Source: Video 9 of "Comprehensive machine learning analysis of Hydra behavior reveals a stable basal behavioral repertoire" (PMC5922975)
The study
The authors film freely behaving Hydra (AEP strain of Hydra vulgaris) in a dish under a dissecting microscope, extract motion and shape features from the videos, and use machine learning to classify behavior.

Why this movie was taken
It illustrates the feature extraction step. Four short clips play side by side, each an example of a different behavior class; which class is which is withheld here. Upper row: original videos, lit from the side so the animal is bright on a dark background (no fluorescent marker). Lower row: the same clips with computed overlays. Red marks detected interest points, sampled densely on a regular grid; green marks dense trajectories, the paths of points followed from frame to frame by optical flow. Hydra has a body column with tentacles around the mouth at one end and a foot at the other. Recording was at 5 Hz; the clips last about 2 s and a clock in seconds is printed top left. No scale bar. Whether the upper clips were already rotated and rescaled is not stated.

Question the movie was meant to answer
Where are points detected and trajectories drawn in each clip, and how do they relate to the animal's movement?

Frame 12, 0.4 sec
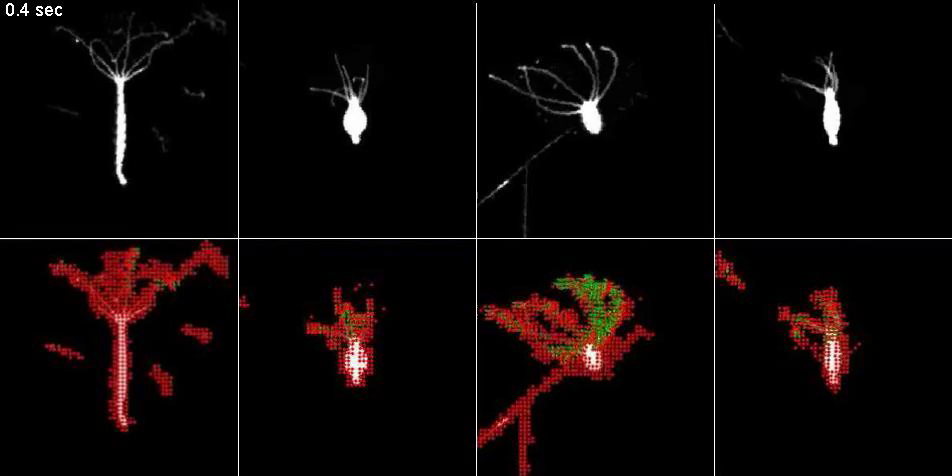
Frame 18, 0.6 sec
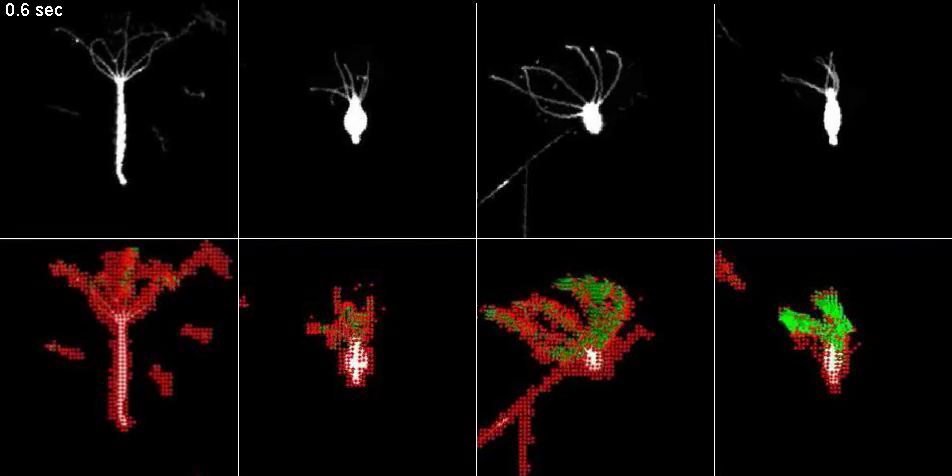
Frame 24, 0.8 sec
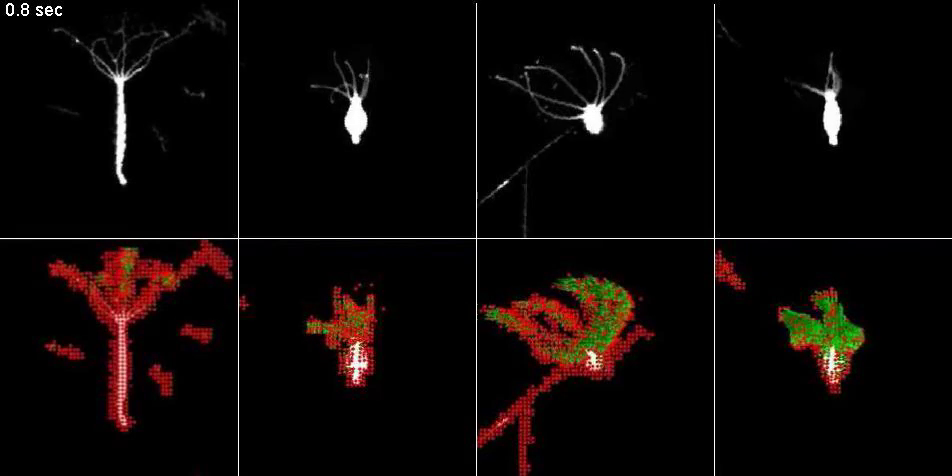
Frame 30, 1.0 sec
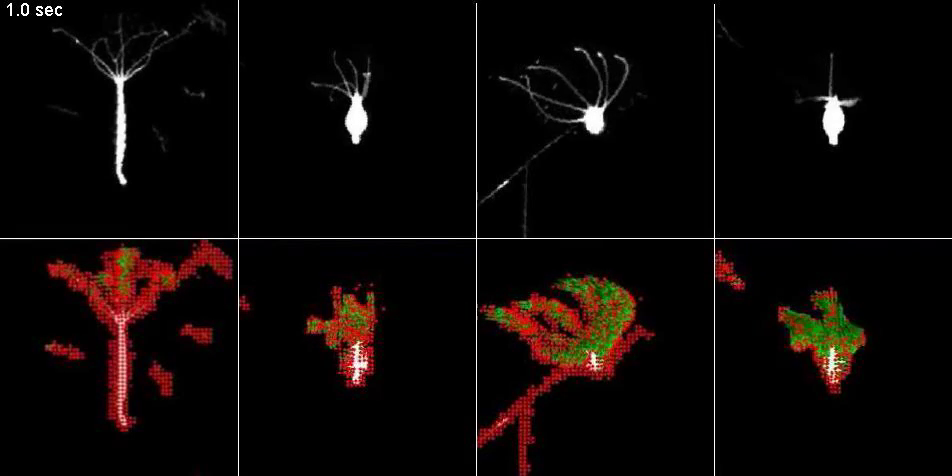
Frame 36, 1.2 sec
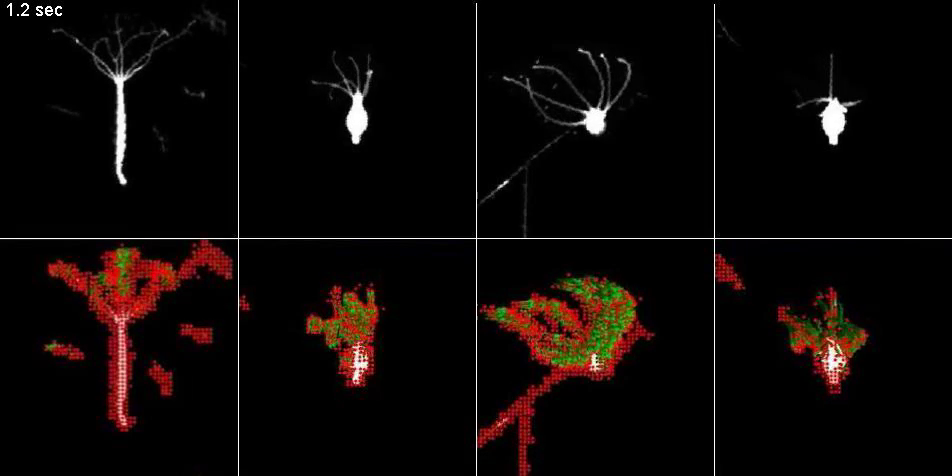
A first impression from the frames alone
Tentacles rearrange one recorded frame before the column shortens. Seen: at 0.8 s the side tentacles have drawn in and the cluster has come apart, while the column keeps its length to within a few per cent. At 1.0 s the column is shorter and wider over a fixed foot. This argues against the tentacles being passively tugged by a contracting body. Known: separate nerve nets and ectodermal longitudinal fibres serve the tentacles and column, and other work has described early firing at the tentacle base and neck at the onset of some contractions (PMC8144215). Inference: excitation may start in or reach the crown first. A common signal with a slower response in the heavier, fluid-filled column would look the same. The lead is a single 0.2 s sample.

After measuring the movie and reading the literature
Hydra's tentacles and body start contracting together
In one clip a Hydra's tentacles looked as if they moved a fifth of a second before its body shortened, but finer measurement shows the body already widening in that same frame, and in 17 to 19 of 27 panels of another movie tentacles and body also began moving within the same frame.

What cannot be tested comes first: at 5 Hz, with no calcium signal, a tentacle lead shorter than 0.2 s and the site where excitation starts are out of reach.

A contracting Hydra shortens its column and moves its tentacles. The first reader saw tentacles rearrange at 0.8 s and the column shorten at 1.0 s, and suggested that excitation begins in the crown.

The visible part is real. Each sample is a distinct image. At 0.8 s the curled tips vanish and the left tentacle dims and droops. The large drop in column length, 55 to 47 pixels, comes at 1.0 s.

But the column is not still at 0.8 s. Mid-column width was 16.8-16.9 pixels in four earlier images and 17.56 at 0.8 s. The lower column and peduncle widened too, and head and tentacle bases moved footward. These are 10-17% of the changes reached by 1.2 s, and 5 to 15 standard deviations from a baseline of only four images. A sideways shift of the animal at 0.6 s gave no widening. Against this reading, neck and upper column did not widen, and tentacle light had already lost 48% of its eventual loss. The tentacle bases also rose slightly at 0.6 s, together with the sideways shift.

The likely reason for the impression is visibility: thin, dim tentacles blur and fade after a small movement (tip brightness about 59 to 18), while a thick, near-white column hides a one-pixel change. This is inference. A simple double exposure does not reproduce the dimming, so tentacles probably move on their own as well.

Video 18 shows further initial contractions. In 27 panels with a detectable column onset, the same motion measure was applied to column edge and tentacles. First motion fell in the same sample in 17-19, tentacles were first in 2-3 and later in 4-7, depending on threshold. An earlier test using column width gave 14 same, 5 first, 7 later, 1 never. Quiet periods cross threshold in 5 of 79 samples, so a few early crossings are expected by chance. Panels come from few animals and may overlap, so this is descriptive.

The source figures and passages checked do not plot this timing. The nearest paper, PMC8144215, reports early firing at tentacle base and neck, and peduncle neurons firing alone at burst onset. PMC8324302 reports whole-body muscle calcium in bursts and separate tentacle pulses.

Conclusion: a one-frame tentacle lead is not supported in this event, and is not consistent across the 27 panels.

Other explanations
1) Tentacles truly lead by less than 0.2 s (about 0.12). For: large crown change at 0.8 s while neck and upper column are still unwidened; 2-3 of 27 video 18 panels (5 of 27 by the width test) have tentacles first. Against: mid, lower column and peduncle have changed at 0.8 s; tentacles are later in 4-7 of 27; early crossings are about what the 5 of 79 false-alarm rate gives.
2) Tentacles only tugged by the body (about 0.1, may coexist with joint onset). For: bases descend with the head. Against: curled tips vanish while the head has moved about 1.6 px. Not tested directly, because single tentacles cannot be followed through the blur.
3) Exposure mixture of the 0.6 and 1.0 s states with saturation hiding shortening (about 0.1). For: a 10% mixture gives mid width 17.5-18.5 and head 91.3, close to observed. Against: it leaves tentacle light 49, observed 38. Exposure time was not found, so blur from continuous motion is untested.
4) Repeated or spliced frames in the upper row: excluded.

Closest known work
Nearest: PMC8144215 (passages read). Neurons at tentacle base and neck fire before the rest of the body circuit at onset of body contraction, more readily with stronger blue light; peduncle neurons alone fire first at burst onset. Same theme, regional order at onset; differs in being neuronal calcium, not movement, with the tentacle subset not imaged.
PMC8324302 (passages read): ectodermal muscle calcium is high in the whole body in bursts and in the tentacle region in separate tentacle pulses. Compatible with joint onset; no tentacle-column latency in the passages read.
PMC7452734 (word search only) and PMC10770230 (passages): nothing on this order found.
Left as new: nothing established; shared onset at 5 Hz is an ordinary result.

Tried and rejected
Hard-threshold length and width work in whole pixels and miss the 0.8 s change. Threshold-based tip position overstates retraction. A two-image exposure mixture does not reproduce the tentacle dimming. The first video 18 test compared unlike measures (column width, tentacle motion), so a symmetric test and a quiet-period sham were added. Its 27 panels were chosen by column width onset, which excludes tentacle movements with no following contraction. Noise matching for duplicate panels found one strong match, (1,4) and (5,6); the rest is ambiguous. Video 5 is too sparse for onset timing.

